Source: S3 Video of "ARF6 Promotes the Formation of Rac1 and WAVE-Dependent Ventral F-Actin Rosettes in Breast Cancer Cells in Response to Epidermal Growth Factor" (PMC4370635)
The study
The authors use human MDA-MB-231 breast adenocarcinoma cells to ask how ARF6 activity affects the actin cytoskeleton at the cell surface. They express ARF6 mutants, silence genes with siRNA and stimulate cells with EGF, then image fixed and living cells.

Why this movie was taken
Most of the live imaging used cells on flat cross-linked gelatin; here the cells sit on a layer of fibrillar collagen. The cells stably express ARF6T157N, a fast-cycling mutant that mimics ARF6 hyperactivation, and transiently express GFP-tagged cortactin (green), an F-actin-binding protein. Type I collagen fibrils carry an Alexa Fluor dye (red). Cells were plated on the collagen for 30 min, then imaged by spinning-disk confocal microscopy, one z-stack every 30 s. The printed clock runs from 0 to 21 min. Scale bar 10 µm. The inset at top right magnifies the boxed region.

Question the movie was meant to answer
How is cortactin distributed in these cells on fibrillar collagen, and does its distribution over time bear any relation to the fibres?

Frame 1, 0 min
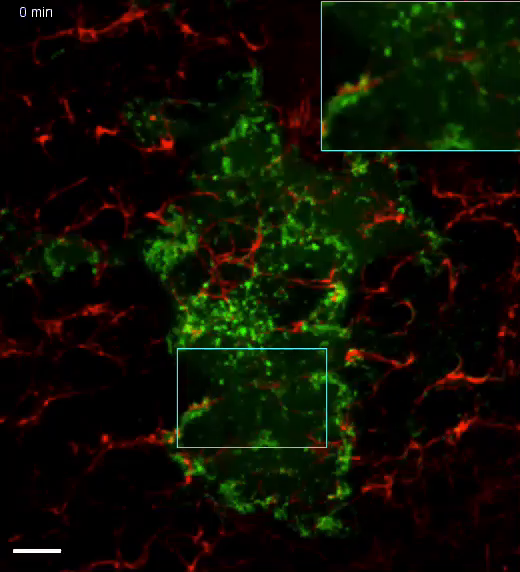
These MDA-MB-231 cells, plated half an hour earlier, are meeting a mesh of type I collagen fibrils that they can grip, bend or pull. Cortactin binds F-actin and the Arp2/3 complex and stabilises branched filaments, so GFP-cortactin enrichment probably marks sites of branched actin: protruding edges, endocytic sites, adhesion-linked structures or invadopodia. ARF6 normally cycles between GDP and GTP at the plasma membrane and endosomes, steering membrane traffic, lipid signalling and Rac-dependent actin assembly. The T157N mutant exchanges nucleotide quickly, so ARF6 signalling is expected to run high. The movie tests whether the resulting actin structures form and persist in relation to fibres.

At the start, the cells already hold cortactin in many discrete assemblies above a faint cytosolic pool: dots, short bars and small clusters, dense in one central area, with broken patches along the margins. Some assemblies lie against collagen; in the boxed region a curved band of cortactin follows a fibril at the cell edge, with partial overlap. Many other dots have no resolvable fibril beside them, and several fibrils within the cells' outline carry little cortactin. Contact is therefore neither strictly required nor sufficient here, although dim or out-of-plane fibrils could be missed. One frame cannot show whether fibres recruit cortactin or cells gather fibres.

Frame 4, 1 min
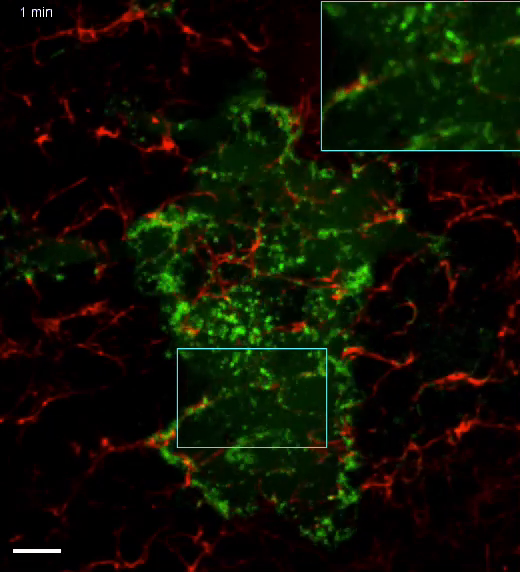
Cortactin assemblies are rebuilding on a scale of tens of seconds, while most collagen fibrils hold their place. At the left margin a compact cortactin patch opens into a hollow ring whose outer side advances a few micrometres. In the upper lobe separate patches join into an arc that spreads outward. Such spreading fits branched actin assembling at the front and disassembling behind it, with cortactin binding the newest network; hyperactive ARF6 probably feeds this through Rac. These could be ventral actin rings or waves, dorsal ruffles or protruding edges, and this view does not settle which.

Fibres may guide part of this. The boxed band now lies straighter and closer along its fibril, and the left ring's upper rim meets a fibril. Yet both rings also cross areas without resolvable collagen, and the collagen mesh beside the left ring barely deforms, so its opening is not simply cortactin carried by moving fibres. The central dots rearrange, but their cluster persists.

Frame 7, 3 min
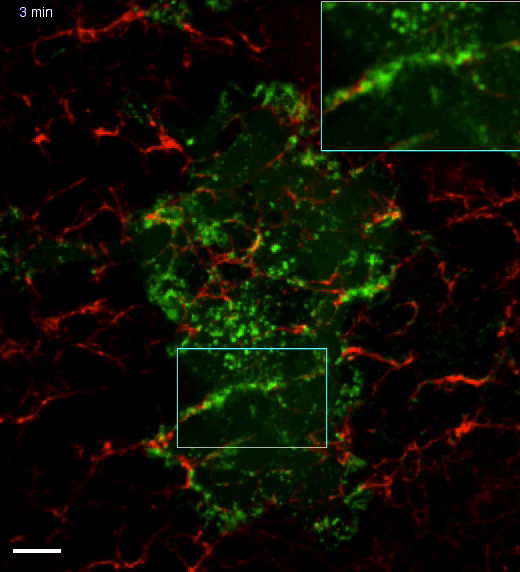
Cortactin is now building up along collagen that was already in place, the clearest sign so far that fibres can organise these actin assemblies. In the boxed region, separate patches on the fibril brighten and join over about two minutes into a nearly continuous band, bridging the gap between fibril segments visible at 1 min. The fibril barely moves, so cortactin comes to the fibre here rather than being carried with it. Near the cell centre, a short curved fibril also gains cortactin along its length. In other cells, type I collagen fibrils induce linear invadosomes, actin structures that follow the fibre and form through the collagen receptor DDR1 (PMC4745666); this band could be related, though no invadosome marker or matrix breakdown is shown. MDA-MB-231 cells bind collagen I mainly through β1 integrins, with DDR1 as a second sensor (PMC7404217), so either receptor could promote branching here. The boxed band also borders a darker area, however, so a ruffling cell edge lying over the fibril could contribute.

Elsewhere, actin remodels without following fibres so closely. The upper lobe's ring opens outward into folded ribbons at the margin, leaving a cleared interior, which favours a protruding or ruffling edge there. Loose cortactin patches in the lower cell fade, while the central dots persist as a cluster.

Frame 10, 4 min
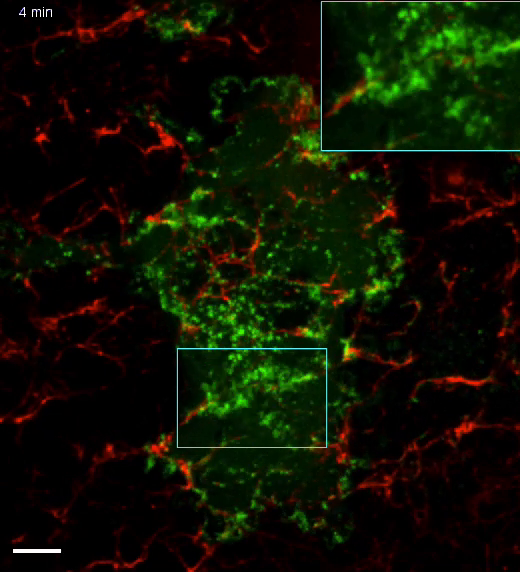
Cortactin assembly that began on the boxed fibril now spreads away from it, so the fibre looks more like a starting line than a lasting scaffold. The narrow band broadens within about 30 s, then opens into irregular, folded fronts on both sides while the fibril stays in place and its outer end loses most of its cortactin. A separate patch nearby also enlarges away from any obvious fibril. Such behaviour fits branched actin spreading as a wave along the membrane as older network disassembles, probably sustained by ARF6-driven signalling. A ruffle folding over the fibre remains possible.

The central curved fibril and the collagen bundle at the right margin also lose cortactin, so these contacts last only minutes. Just below that bundle, cortactin patches reorganise into an arc at the cell edge. A small collagen fragment beside it moves inward by roughly 3–4 µm, as a thin cortactin-bearing projection disappears, suggesting that retraction pulls on it.

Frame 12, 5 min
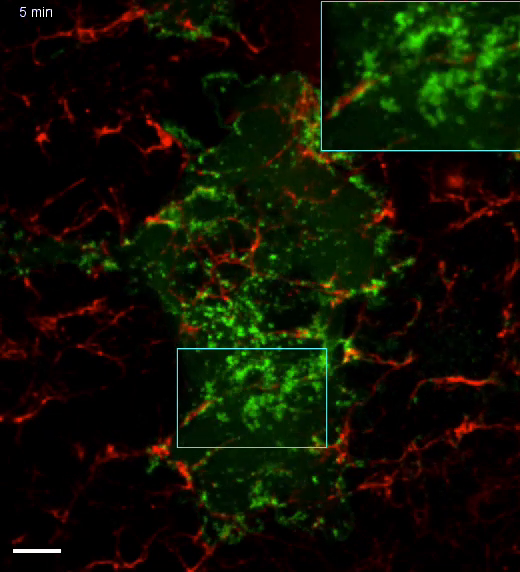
The branched actin in the boxed region keeps moving off its fibril, which supports the earlier reading of the fibre as a starting line. Within a minute the cortactin fronts separate: one forms an arc on one side, the other a cluster on the opposite side, and the inner stretch of fibril between them is left largely bare. The cluster first merges into broad folds, then breaks into curls and dots. That fits new network assembling at the fronts while older network disassembles behind, though folding ruffles could look similar. The outer fibril keeps only a thin residual trace, while the far stretch beyond the bare part still carries bright cortactin, so release is not simultaneous along one fibre.

At the right margin, the arc breaks into an inner patch and an outer bar that reaches a little further out, while higher up, dots extend into a strip beside the collagen bundle. The upper lobe's edge thins and advances about 1.5 µm over an area without resolvable collagen. In the lower cell, cortactin gathers into a new bright cluster. The surrounding collagen barely moves, so fibre displacement cannot explain this remodelling.

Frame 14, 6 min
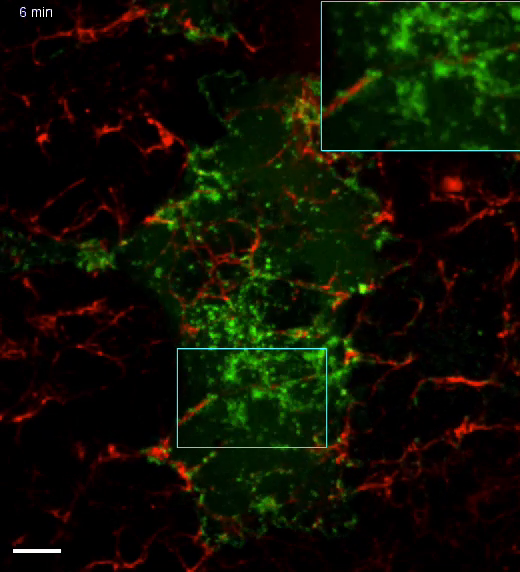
Branched actin keeps turning over around the boxed fibril, and cortactin now loads it again. Bright patches return to the inner stretch that was nearly bare a minute ago, while the outer segment keeps a thin trace that ends in a small spot. Alongside, the large cluster opens: its middle clears while separate patches lie either side, one roughly 4 µm nearer the outer fibril. This fits a spreading actin ring that disassembles in its interior, perhaps with an ARF6-supported feedback letting the same fibre nucleate again.

At the cell margins, contacts with collagen are also brief. On the upper left, a cortactin-rich protrusion beside a collagen knot withdraws about 5 µm and the knot stays put, so this retraction does not visibly pull the matrix. On the right, the "outer bar" loses its cortactin and exposes a thin fibril, so that bar probably lay along collagen; the neighbouring patch condenses into one bright spot. In the left-hand projection, scattered cortactin gathers into a compact cluster with little resolvable collagen.

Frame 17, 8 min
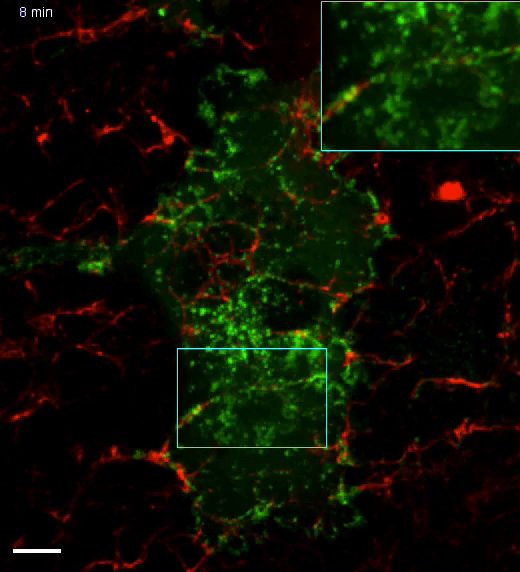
Branched actin now reloads the outer half of the boxed fibril, so this one fibre supports repeated rounds of assembly. Over about two minutes, cortactin grows from flecks along its side into a short, bright band, while the fibril stays where it was. This strengthens the idea that collagen contact locally restarts Arp2/3-driven branching, probably through receptors such as integrins. Along the inner stretch, cortactin thins from patches to a narrow line that still follows the fibre. The nearby cluster first condenses, then breaks into faint curls around a wider cleared area, as expected if old network disassembles while new assembly returns to the fibre.

At the right margin, the bright spot stretches along a fibril and fades, and a thin strip appears on the neighbouring edge. Higher up, the strip beside the collagen bundle condenses into a crescent as the bundle becomes more compact, perhaps through local pulling. In the upper lobe, cortactin thickens along the edge without obvious collagen, so fibres are still not required.

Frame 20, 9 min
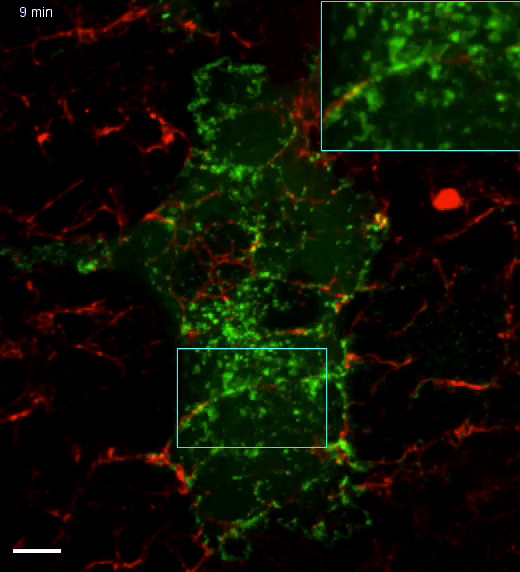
Branched actin assembles on two collagen structures that have stayed where they are, so re-use is not special to the boxed fibril. At the right margin, the crescent beside the compact collagen knot breaks up while cortactin builds on the knot itself, which does not move. The central curved fibril, bare since about 4 min, regains bright cortactin. Both gains appear within about a minute, consistent with local Arp2/3 activation at collagen contacts, perhaps through integrins.

In the boxed region, curls beside the outer fibril brighten and then shrink to dots, while the band on that fibril persists but thins. Broader folds now collect along the inner stretch.

Away from resolvable fibres, cortactin in the upper lobe opens into a thin outline around a cleared interior as the margin advances 1–2 µm, and small loops form at the lower cell's edge, fitting protrusion or ruffling. A collagen clump outside the cortactin-positive cells drifts about 2 µm with no visible contact, so these cells need not be pulling it.

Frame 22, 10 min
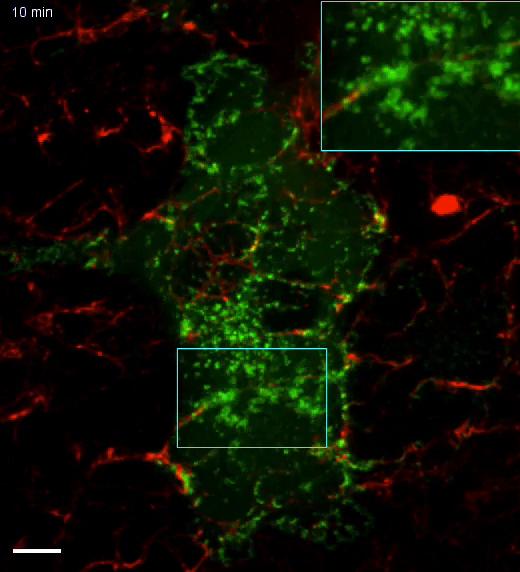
Branched actin reorganises around the boxed fibril again, now gathering on the side opposite the earlier folds. Within about 30 s the folds break into dots while cortactin patches collect across the middle stretch. They then thicken on the fibre, and a separate folded cluster grows a few micrometres away as nearby dots fade. The outer band thins and exposes collagen that has barely moved, so the peak of assembly has passed from the outer to the middle stretch along the fibre. Local assembly and disassembly, probably Arp2/3-driven, explain this better than fibre transport, though ruffling could contribute.

A stationary collagen bundle at the lower-left margin gains cortactin along its cell-facing side, another recruitment to existing matrix, while the right-hand knot reaches its peak enrichment and holds it. Away from resolvable fibres, the upper lobe advances another 1–2 µm and a small loop at the lower edge breaks up.

The collagen clump drifts another 1 µm and a neighbouring fibril shifts slightly with it, so strain through connected mesh is possible after all, perhaps from the dim cell nearby.

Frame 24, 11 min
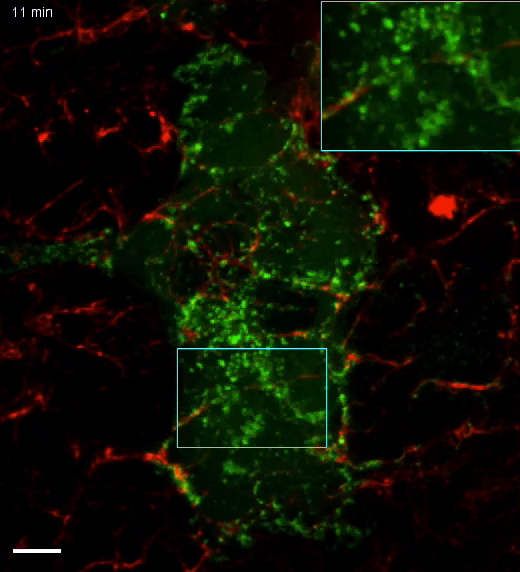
Branched actin leaves the boxed fibril again, repeating the load-and-release pattern seen at 4–5 min. Cortactin on the middle stretch breaks into dots and exposes collagen that has stayed put. The folded cluster first splits into short columns, then regroups about 4 µm farther from the fibre, while a thin arc extends from the inner stretch toward the right margin. The outer segment keeps only a narrow trace. Assembly at advancing fronts with disassembly behind would explain this; ruffling remains possible.

Loading and release are not synchronised across the cells. The right-hand knot sheds most of its cortactin within about a minute without moving, while cortactin builds up around a stationary fibril along the rim of the round, cortactin-poor area above the box. That area keeps a faint signal above the background outside the cells, so it is probably a nucleus excluding cortactin rather than a gap. Without obvious collagen, a compact patch forms in the lower cell, the lower-edge loops collapse into a ragged band, and the upper lobe advances about 2 µm.

The collagen clump shifts another 0.5 µm or so toward the cells, together with its neighbouring fibril, which keeps strain through connected mesh possible, though its source is unclear.

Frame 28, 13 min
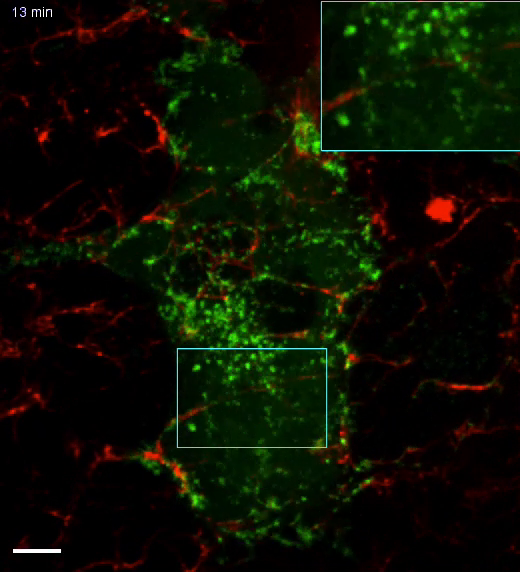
Branched actin disassembles across most of the boxed region and is rebuilt elsewhere, so stable collagen does not keep cortactin in place. The folded cluster breaks into curls, shrinks to a dot and vanishes within about two minutes. The fibril, which has barely moved, is left almost bare, with bright dots mainly on the side of the central cluster.

The collagen bundle between the upper and right lobes shows the opposite phase: thin cortactin patches thicken steadily into a dense mass over it. The fibril along the rim of the probable nucleus keeps its cortactin for about another minute, then loses most of it as folds reach the right margin and condense there. This load-and-release resembles the boxed fibril's, supporting transient local Arp2/3 activation at fibres, though a ruffle could look similar.

The upper lobe advances about 3 µm toward a collagen hook, which straightens slightly, so the edge may push it. The distant clump and its neighbouring fibril shift another 1 µm or so.

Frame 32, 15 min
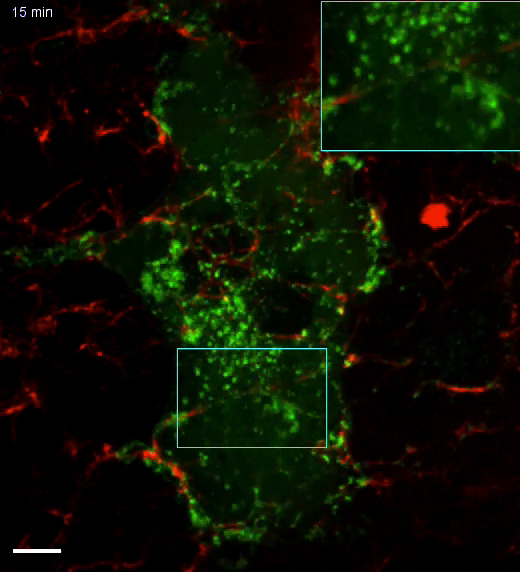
Branched actin disassembles on the collagen bundle between the upper and right lobes, completing the build-up seen at 13 min. The dense cortactin mass thins steadily over two minutes and leaves nearly bare collagen in place, so this is another load-and-release on a stable fibre. Meanwhile, cortactin along the right margin joins into a band overlapping the collagen knot there. This is at least its third round of enrichment, after those near 2–3 and 10 min, with about 6–7 min between peaks.

Other fronts start without resolvable collagen. Beside the central cluster, cortactin spreads several micrometres along the cell's left margin and swells into a broad folded mass. In the box, a small curl appears off the fibril and grows into an arc that, by 15 min, reaches the fibril's thin side branch, while cortactin returns to the main fibril only at its outer end. Local feedback, probably ARF6-supported, may therefore nucleate waves or ruffles anywhere, with fibres as favoured but temporary sites. The upper lobe's left edge also meets the collagen hook and briefly lines it with cortactin.

The distant clump moves about 1.5 µm closer, but its neighbouring fibril barely follows, weakening the case for strain through connected mesh.

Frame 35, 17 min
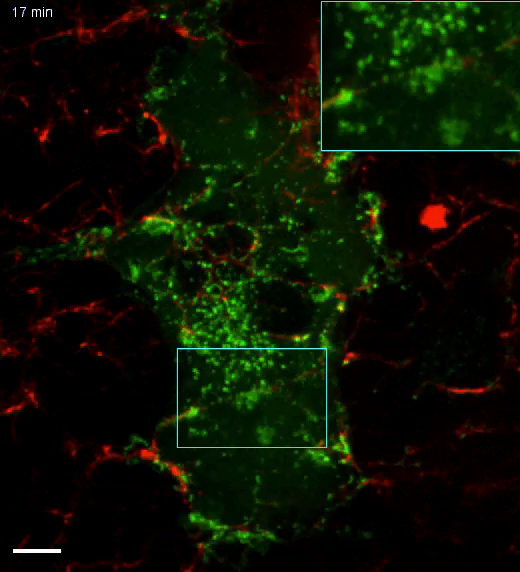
Branched actin fronts that began away from resolvable fibres now reach collagen, so waves and fibres probably meet in both directions: a fibre can start a front or receive one. The folded mass on the left margin first opens and thins, then largely disassembles while cortactin builds a thick band on a stationary fibril several micrometres away at its upper end. Front capture at a collagen contact, perhaps receptor-dependent, is plausible, but independent assembly there would look similar.

In the box, the arc breaks up as cortactin gathers against the middle of the fibril, then swells beside it. The outer end reloads more strongly, while a diffuse patch forms well off the fibre. Above the box, a cortactin spot at one end of a fibril along the rim of the probable nucleus lengthens along it, a further round of loading there.

The lower-left collagen bundle keeps a moderate, patchy lining of cortactin without moving. The distant clump barely shifts, so matrix drift cannot account for this turnover.

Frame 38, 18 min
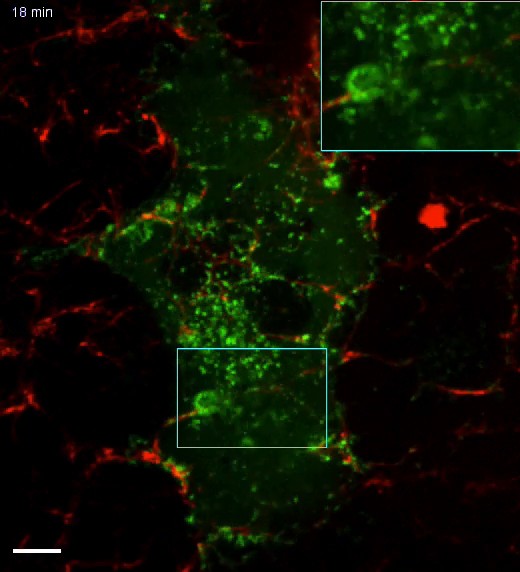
Branched actin opens from the outer end of the boxed fibril into a ring, the clearest case yet of a front launched from collagen. Over about 90 s the bright cortactin spot there swells into a tuft, then clears inside, leaving a ring about 5 µm across that still touches the fibre, which stays in place. The peak of cortactin meanwhile advances along the fibre from its outer end at roughly 3 µm/min, a little faster than the mean of about 1.6 µm/min for Arp2/3-containing ventral waves in U2OS cells (PMC3206032). This fits Arp2/3-driven assembly at the rim with disassembly behind. The ring lies within the cell's outline, which favours a ventral wave or circular dorsal ruffle over a protruding edge. Cells with the same mutant on flat gelatin form similar rings at the ventral surface in TIRF, which makes a ventral structure more likely.

A small patch inside the upper lobe enlarges, fragments and forms a looser ring with no resolvable collagen nearby. Ring formation therefore seems intrinsic to this actin system, perhaps ARF6-sustained, with fibres biasing where it begins.

Elsewhere, cortactin largely leaves the right-hand knot, and the left-margin band thins over its stationary fibril while folds spread on both sides. The boxed mid-fibril cluster and the diffuse patch also break up, while a compact mass condenses below the bundle between the lobes.

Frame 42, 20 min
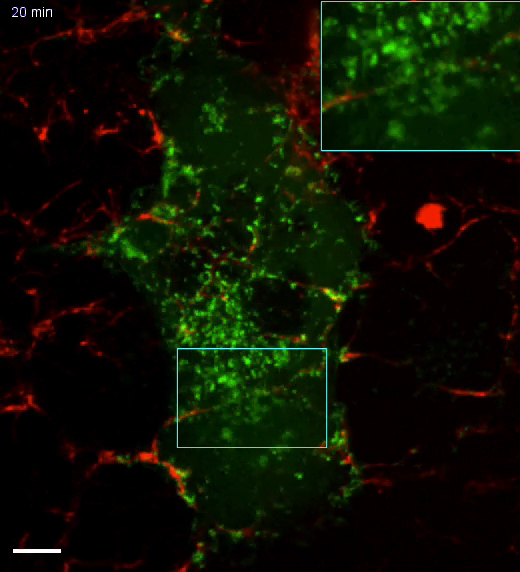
The ring launched from the boxed fibril breaks up as its front spreads, ending another load-and-release cycle. It fragments within about 30 s, then splits into a patch on the side of the central dots and an arc across the fibre. The cortactin peak on the fibre moves on from the outer to the middle stretch during this spread, as expected of a travelling front. By 20 min scattered curls and a patch among the central dots remain, and the stationary outer fibril is nearly bare. This fits branched actin assembling outward while older network behind it disassembles.

The upper lobe's looser ring opens into an arc, then fragments beside the collagen bundle, while a separate cluster appears roughly 10 µm away without resolvable collagen. Fronts therefore still arise without fibres. On the lobe's left edge, cortactin builds a band beside the collagen hook, with a bar extending into the cell, then breaks into patches.

The mass between the lobes disassembles, and the right margin withdraws 2–3 µm without pulling the knot along, so the cell's grip on it is probably weak by now. Just above the box, cortactin reloads strongly on a stationary collagen junction beside the probable nucleus.

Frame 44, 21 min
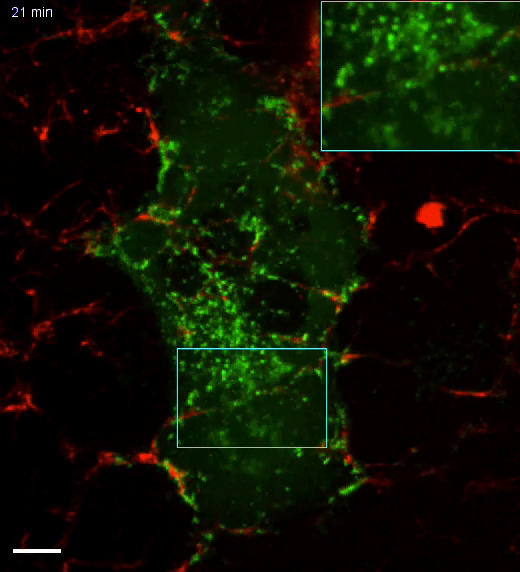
Branched actin repeats the same cycle to the end of the movie: it builds on collagen, then spreads off it. Within about a minute, cortactin at the upper end of the central curved fibril swells into a folded tuft, while the fibril's lower stretch thins but keeps part of its lining, without moving. The junction above the box loses much of its cortactin as patches gather on the adjoining margin, so that reload was also brief.

In the upper lobe, the fibre-free cluster disperses while cortactin thickens at the edge against the collagen mesh. The band beside the hook persists, but its inward bar disappears. A short, bright bar condenses where the lower right margin meets a fibril. In the box, only dots, faint patches and a small bar beside the outer fibril remain.

Overall, fibres bias where cortactin assembles but neither hold it nor are required. Across the movie, about 30% of the collagen under the cells carries bright cortactin, against about 10% expected by chance, yet nearly two thirds of bright cortactin lies more than about 0.6 µm from any resolved fibre. Receptor signalling at collagen plus ARF6-driven feedback could explain this, but without a control cell the mutant's contribution is untested here.

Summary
Cortactin binds the branched filaments made by Arp2/3, so its enrichment reports where these cells are assembling branched actin. In cells expressing fast-cycling ARF6, this network is rebuilt over tens of seconds to minutes. At 0 min cortactin sits in dots, bars and margin patches. At 3 min it joins into a band along the boxed fibril. By 5 min it has spread off as folded clusters, leaving part of the fibre bare. The fibril reloads at 8–10 min, is released at 11–13 min, and launches a ring from its outer end near 18 min that fragments by 20 min. In the last round the peak of cortactin travels along the fibre from its outer end at roughly 3–4 µm/min; the reload at 8–10 min also passes from the outer to the middle stretch. Other contacts, including the right-hand knot, the central curved fibril and the bundle between lobes, follow similar, unsynchronised cycles. Curls, arcs and rings also arise without resolvable collagen, such as the curl at 14 min and the upper lobe's ring at 18 min. A central dot cluster persists throughout. Collagen is not wholly passive: the bundle at the right margin gathers into a compact knot and moves about 3–4 µm inward, and the lower-left bundle shifts 3–4 µm. Assembly at advancing fronts with disassembly behind fits the cortactin changes. Receptor signalling at collagen (β1 integrin or DDR1) and ARF6–Rac feedback probably drive them.

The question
Cortactin occupies dots, margin bands and transient folds, arcs and rings, and it is related to the fibres locally and briefly. Fibres under the cells carry bright cortactin about three times as often as displaced copies of the same fibres (about 30% against 10%), at every time point tested. Yet nearly two thirds of bright cortactin lies away from resolved fibres. Over time, the boxed fibril is lined at 3 min, partly bare at 5 min, loaded at 10 min, mostly bare by 15 min and launches a ring at 18 min, while moving only about 1–2 µm. Cortactin therefore comes to the fibre and leaves it. Fibre-free assemblies show that collagen is not required, although dim fibrils could be missed; in the companion movies, the same mutant forms rosettes and rings on flat gelatin. This is one field, dorsal and ventral structures are not separated, and no control on collagen shows what the ARF6 mutant contributes.

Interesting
First, individual contacts reload: the boxed fibril and the right-hand knot each load three times, with roughly 6–8 min between peaks. This suggests an excitable actin system with a recovery period. I am confident of the reloading, less so of the mechanism. In U2OS cells, ventral actin waves depend on Rac and on cycles of integrin engagement (PMC3206032), while type I collagen can induce linear invadosomes through DDR1 (PMC4745666). Kymographs along many fibrils, a Rac activity sensor, and blocking β1 integrin or DDR1 separately would test these.

Second, the central dots stay clustered beside the round, probably nuclear, cortactin-poor areas while nearby fronts come and go, so cortactin may serve two machineries: endocytic, endosomal or invadopodial dots, and spreading waves. A similar field of fine dots appears in TIRF on gelatin, which suggests that such dots can lie near the ventral membrane. The contrast is clear, but the dots' identity is a guess. Co-imaging clathrin, an endosomal marker and TKS5 would help.

Third, the collagen clump beyond the right margin is absent at 0 min, a faint haze from 3 min and bright and sharp by 8–10 min. It travels roughly 7–8 µm between 6 and 15 min, then nearly stops, while neighbouring fibrils move much less. It may be a loose aggregate entering focus, or collagen carried by an unlabelled cell; my confidence is low. A membrane dye and the full z-stacks would distinguish these.

